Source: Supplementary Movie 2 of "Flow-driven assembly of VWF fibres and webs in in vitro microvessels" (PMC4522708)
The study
The authors build small vessels in collagen gel, line them with human umbilical vein endothelial cells, stimulate the cells to secrete VWF, a large adhesive blood protein, and study how vessel shape, flow, the VWF-cutting enzyme ADAMTS13 and blood cells affect it.

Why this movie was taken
It tests the role of GPIbα, the VWF-binding subunit of a platelet receptor. A microvessel network, which looks like the study's grid design, was stimulated with PMA (phorbol myristate acetate), then perfused with reconstituted human whole blood containing the GPIbα-blocking antibody AK2. ADAMTS13 was not inhibited. Magenta is fluorescent anti-CD41a on platelets; VWF and endothelium are not shown in a separate colour. Single panel, live fluorescence imaging. The methods give 1–5 frames per second and 15 min to 1 h of perfusion for such experiments; the exact timing, scale and flow direction here are not stated. Many frames in the file are repeats.

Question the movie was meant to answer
With GPIbα blocked, do platelets attach in the stimulated vessels during perfusion and, if so, where, how many, and do they stay?

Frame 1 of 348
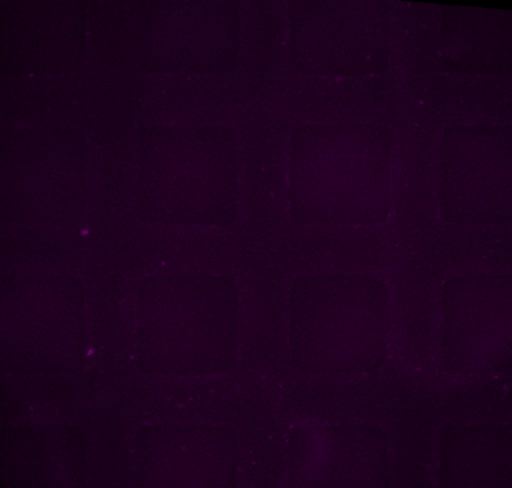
Endothelial cells line a grid of intersecting channels in collagen, with square islands of gel left between them. PMA was given to make these cells release VWF from their Weibel–Palade bodies. In flowing blood, secreted VWF can stay anchored to the endothelium, stretch into fibres and expose its A1 domains. Platelets normally catch A1 through GPIbα, a fast-forming bond that can hold a cell against shear, and firmer adhesion through activated αIIbβ3 can follow. ADAMTS13 is free to cut stretched VWF here, so fibres may also be shortened or released. AK2 occupies GPIbα, so the experiment asks whether platelets can still attach without that first catch. The anti-CD41a label binds αIIb, a different receptor, so blocked platelets should still be visible.

At this point the vessels carry little platelet signal. The lumens are no brighter than the gel islands, and only sparse CD41a-positive spots appear, several along vessel edges and near junctions, with two brighter ones that could be small clusters. No platelet-decorated strings or large aggregates are present. One frame cannot show whether these spots are attached or passing, or whether labelled blood has fully filled the network, so this sparse state is a baseline rather than evidence that the block works.

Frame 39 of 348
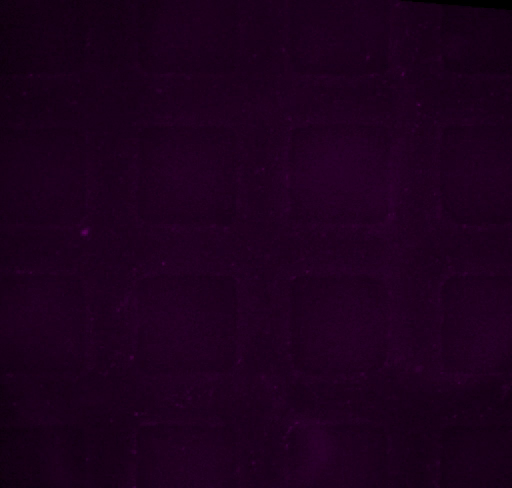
Platelets are gaining a foothold on the wall despite the GPIbα block. CD41a-positive spots that hold still over successive images rise from roughly 57 to 95, and most of the early ones (50 of 57) are still in place, so capture outruns loss.

The two brighter objects behave differently. One stays fixed at a junction corner without growing. The other slides along the side of the lower far-left island, rounds its corner and continues along its lower edge before it is lost. A second mobile clump rounds a corner of the bottom central island and creeps down its side before leaving. It enters from the opposite direction, so it is probably a different aggregate. Both travel down the long channels and toward the far-left side in the cross channels, which is probably downstream. Wall-hugging travel of this kind suggests weak, repeatedly broken contacts, or drift in slow near-wall flow.

The dim spots that stay put show that the block does not exclude attachment. αIIbβ3 binding to VWF or fibrinogen, incomplete AK2 blockade, or trapping could hold them. By the end, faint speckles have gathered beside the lower-left central island, across the channel from where the mobile cluster began, perhaps early deposition, but no platelet-covered strings have formed.

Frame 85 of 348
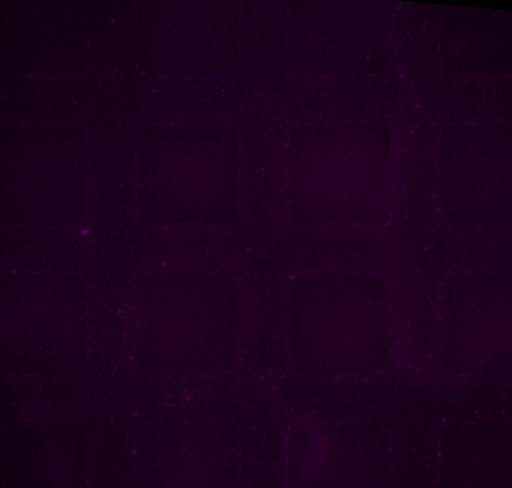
Platelets keep accumulating as scattered small deposits, so GPIbα blockade may limit capture here but does not abolish it. Spots that hold still rise modestly, from roughly 95 to 106, with much of the gain in the lower half of the network, and many deposits become brighter. The long-held junction cluster stays put without growth.

The corner of the lower-right central island shows how a deposit can build. A platelet creeps slowly along that island's top edge and joins a faint spot already at the corner, which then brightens and holds to the end of the interval. Attachment here is therefore preceded by slow travel on the wall. Unblocked GPIbα could allow this, because GPIbα bonds normally let platelets translocate on VWF before αIIbβ3 makes them firm [PMC4284388], but reversible αIIbβ3 contacts or a sliding VWF fibre could look the same.

Larger objects are brief: a bright one slips past another island corner, and an elongated one slides down the near side of the lower-right central island and leaves. These are probably small aggregates touching the wall.

Late in the interval, a faint, short row of evenly spaced platelets appears obliquely across the channel near the lower corner of the lower-left central island. It is the first hint that a short VWF fibre may be holding platelets.

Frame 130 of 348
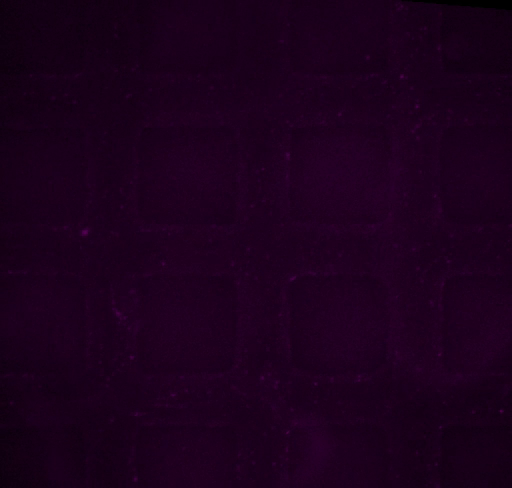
Platelet capture outruns loss under GPIbα blockade, although contacts still turn over. Of roughly 106 stationary spots about 20 are lost, while 35 appear at new sites, leaving about 127. The junction cluster persists without growth, and the island-corner deposit persists with a slight gain. New CD41a-positive spots settle just below the lower-right central island midway through the interval and remain. Other contacts fail: one platelet or small clump moves down that island's side and disappears. A fresh platelet starts to creep along the island's top edge toward the corner deposit, following the path an earlier one took.

The clearest change is beside the lower-left central island, where a compact deposit becomes a short, uneven line of speckles. The oblique row of evenly spaced platelets near that island's lower corner also persists, about a third of an island side long. Platelets may be collecting along small VWF fibres through αIIbβ3, or through GPIbα that AK2 has not blocked, but a rough patch of endothelium could line them up too, and VWF is not shown. ADAMTS13 may help keep any fibres short. No long platelet-covered strings or large aggregates have formed.

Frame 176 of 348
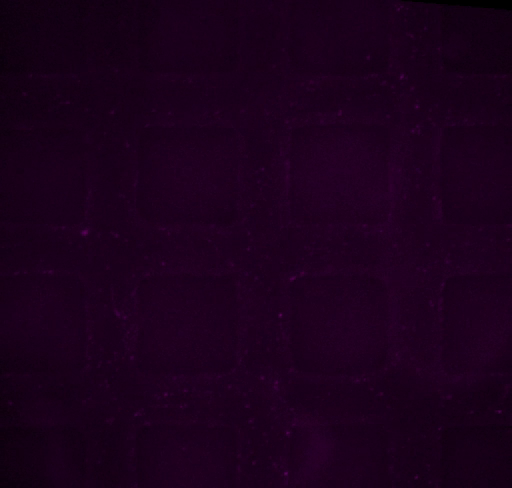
Platelets keep exchanging at the wall under GPIbα blockade, and gains again exceed losses: about 37 stationary spots appear and 25 go, raising the total from roughly 127 to 149. On the lower-right central island, the platelet creeping along the top edge moves closer to the corner deposit and slows beside it. Farther down that island's side, a dim spot suddenly becomes much brighter as a platelet or small clump arrives and holds, so one retained platelet, or the wall beside it, can catch another. αIIbβ3 bonds to VWF or fibrinogen could cause this creep-then-arrest, but so could residual unblocked GPIbα.

Other contacts fail. Some platelets that had settled below the lower-right central island creep along its edge and are lost. The oblique row near the lower-left central island breaks into scattered spots. The speckled line beside that island loses the limb that reached the island's side, but its bright bend and a faint upstream limb remain as a curved strand. If VWF fibres hold these platelets, weak bonds or ADAMTS13 cutting could shed part of them without releasing the whole line. The junction cluster persists without growth, and no long platelet strings form.

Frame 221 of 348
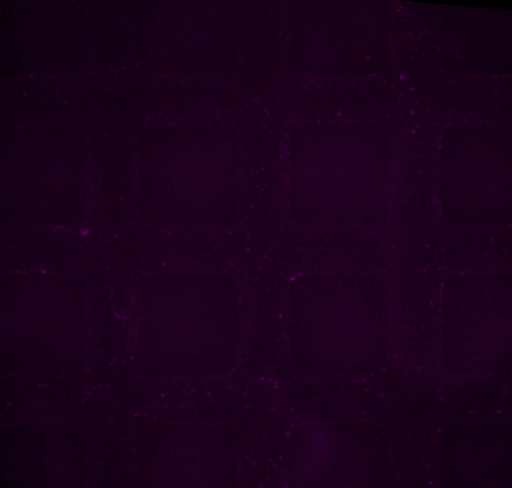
Platelets keep adding to the vessel wall a few at a time under GPIbα blockade, and most established contacts hold: about 130 of 149 stationary spots are retained and the total reaches roughly 168. The junction cluster does not grow, but the corner deposit on the lower-right central island clearly does, its CD41a signal rising by more than half while its neighbour creeps nearer. On the neighbouring lower far-side island, a passing aggregate brushes the top edge and a brighter spot remains close to the corner. A platelet already on the top edge of the lower far-left island persists there in a short row. Retained speckles become more numerous in the channel between the two upper central islands.

Holding is not the same as standing still. A bright spot near the bottom of the central channel slides along the wall until it leaves the field, and other creeping platelets move the same way, probably downstream. Slow slip of weak bonds, or movement of an underlying fibre, could do this.

Beside the lower-left central island, the curved strand keeps its bend while shifting slightly along the channel. Repeated platelet signal along one path is consistent with a wall-anchored VWF fibre held through αIIbβ3 or unblocked GPIbα, but an endothelial edge remains possible. It stays short, and no large aggregates form.

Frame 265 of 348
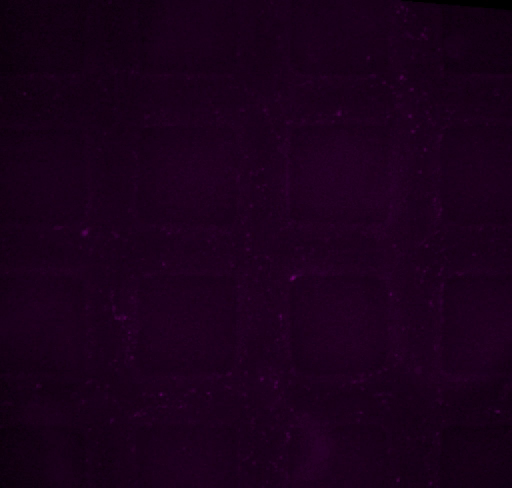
Under GPIbα blockade, platelets still accumulate slowly: about 23 new stationary spots outnumber 16 losses, taking the total from roughly 168 to 188. One platelet or small clump settles on the side of the lower-right central island, near its upper far-side corner, midway through the interval and then stays put. On the same island's near corner, the creeping neighbour reaches the deposit and merges with it. The deposit's CD41a signal rises by about a quarter, so this wall site is still recruiting platelets.

The most telling loss is on the top edge of the lower far-left island, where two platelets of a three-spot row, including the brightest, vanish almost together just after mid-interval. One image catches a streak between them, and the third spot is left dimmer. Near-simultaneous release suggests a shared tether, such as a VWF fibre cut by ADAMTS13 or pulled off the wall. In other flow work, a few VWF strings also detached without ADAMTS13, probably mechanically [PMC7197795], so release alone does not prove cutting.

The junction cluster holds without enlarging. The curved strand beside the lower-left central island persists, with separate speckles continuing below it, which fits platelets dotted along a short VWF fibre or an endothelial border. No large aggregate forms.

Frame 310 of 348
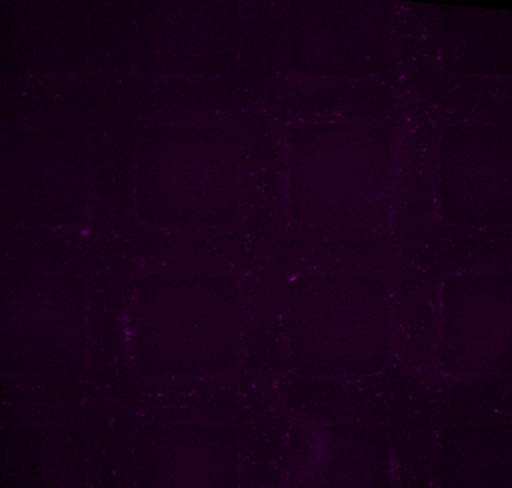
Platelets are still being caught in small numbers under GPIbα blockade, and some now look tethered to something flexible. The upstream limb of the curved strand beside the lower-left central island abruptly slips down the channel, past the strand's bend, and gathers into a compact clump just beyond it, closer to the island's side. The bend itself stays near its old place, as though a fibre had come loose at one end while still anchored at the other. A fixed endothelial border would not move like this, so that explanation weakens. A VWF fibre released upstream, perhaps by weak anchorage or ADAMTS13 cutting, is more likely, although platelet exchange could also reshape the line, and platelet signal in the area rises too.

A second short row of platelets persists obliquely across the far lower corner of the lower-right central island, so strand-like retention is not confined to one site. Spots already lined up along the top edge of the upper-right central island brighten. The deposit on the lower-right central island's near corner grows a little and draws out along the wall, and late in the interval another platelet lands a short way upstream of it. Stationary spots edge up from roughly 188 to 202. The junction cluster still holds without enlarging, and no large aggregate forms.

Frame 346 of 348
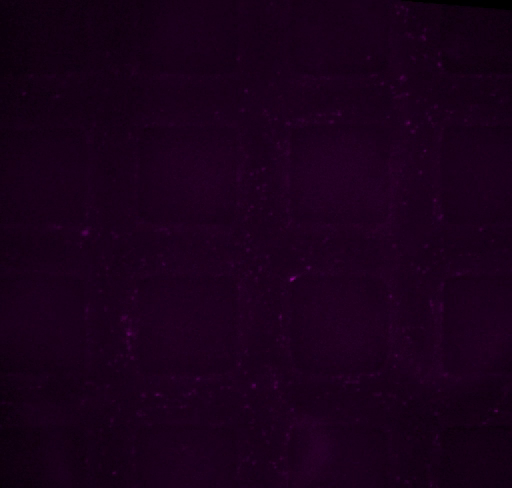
Under GPIbα blockade, platelets end the movie held at scattered wall sites, with most contacts lasting: about 196 of 202 stationary spots remain, few new ones appear, and the total levels off near 210. Beside the lower-left central island, the compact clump becomes part of a broken line along the island's side. Its CD41a signal does not fall as it lengthens, so platelets are probably being added below the clump as well as any flexible VWF tether extending in the flow.

The platelet upstream of the lower-right central island's near-corner deposit creeps closer to it and stays, the same approach that earlier ended in a merger. The oblique row at that island's far lower corner flattens slightly along the edge but keeps its platelets. On the lower far-side island, a second short streak brightens beside an existing one and persists. A hazy, probably out-of-focus signal lower down comes and goes, perhaps a passing aggregate.

The junction cluster still holds without enlarging, whereas the near-corner deposit has become a small aggregate. Platelets therefore can attach, creep and stay, probably through αIIbβ3 or unblocked GPIbα, without forming large aggregates or long strings. A matched unblocked control is needed to measure the antibody's effect.

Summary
PMA was used to make the endothelial cells release VWF, which can stay anchored to the vessel wall and stretch in flow. Platelets normally catch its A1 domain through GPIbα, then hold through αIIbβ3. Here AK2 blocks the first step, and active ADAMTS13 may cut fibres. Elapsed time is unknown, so I give frame numbers.

CD41a-positive spots that hold still number roughly 57 at the start, 106 by frame 85, 149 by frame 176, 188 by frame 265 and 210 by frame 346. Gains exceed losses throughout, and the rise slows toward the end. Many attached platelets creep along the wall, nearly all the same way, probably downstream. A corner deposit on the lower-right central island grows as creeping platelets reach it, its signal rising about fourfold from frame 85 to the end. A curved line of platelets beside the lower-left central island persists, then slips into a clump (frames 267–281) and lengthens again by frame 346. On the lower far-left island, two platelets of a three-spot row let go almost together (frames 243–248). No large aggregate or long string appears.

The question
Yes, platelets attach with GPIbα blocked, but sparsely: along vessel edges, junctions and some channel surfaces, mostly as single spots, short rows or tiny deposits. Many stay. Of about 106 spots at frame 85, some 67 sites are still occupied at the end, including the corner deposit, and the junction cluster lasts throughout. Others slide away or detach.

The counts depend on a brightness threshold, can merge close neighbours, and cannot prove that the same platelet holds a site. The study's companion movie without AK2 (citrated blood, ADAMTS13 active) shows long bright strings and large thrombi over roughly ten times as much of the field by its end. That fits a strong GPIbα requirement, but blood preparation, vessel region and imaging may differ. The movie answers where platelets attach and whether they stay well, and how many approximately. It does not measure the antibody's effect by itself.

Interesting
1. Attached platelets creep one way. Of 95 long-lasting spots that moved appreciably, nearly all went down the long channels or toward the far-left side in the cross channels, while the vessel itself stayed still. Translocation on VWF is normally a GPIbα behaviour [PMC4284388], so this may reveal incomplete blockade; sliding fibres or reversible αIIbβ3 bonds could also do it. Confidence: high for the movement, low for cause. Test: raise the AK2 dose, add an αIIbβ3 blocker, and image VWF.

2. Platelet lines move or let go as units: the strand beside the lower-left central island (frames 267–281) and the row on the lower far-left island (frames 243–248). They may mark short VWF tethers. Confidence: high for the events, low to moderate for VWF. Test: co-label VWF, image faster, and compare with ADAMTS13 inhibited.

3. Deposits differ in recruitment: the corner deposit grows about fourfold from frame 85 to the end, while the junction cluster never grows and may be trapped debris. Spots are also uneven, many in the central and far-side channels and few around the upper far-left walls. Confidence: high for the pattern, low for cause. Test: map flow with beads, stain VWF, and label platelet activation with P-selectin.

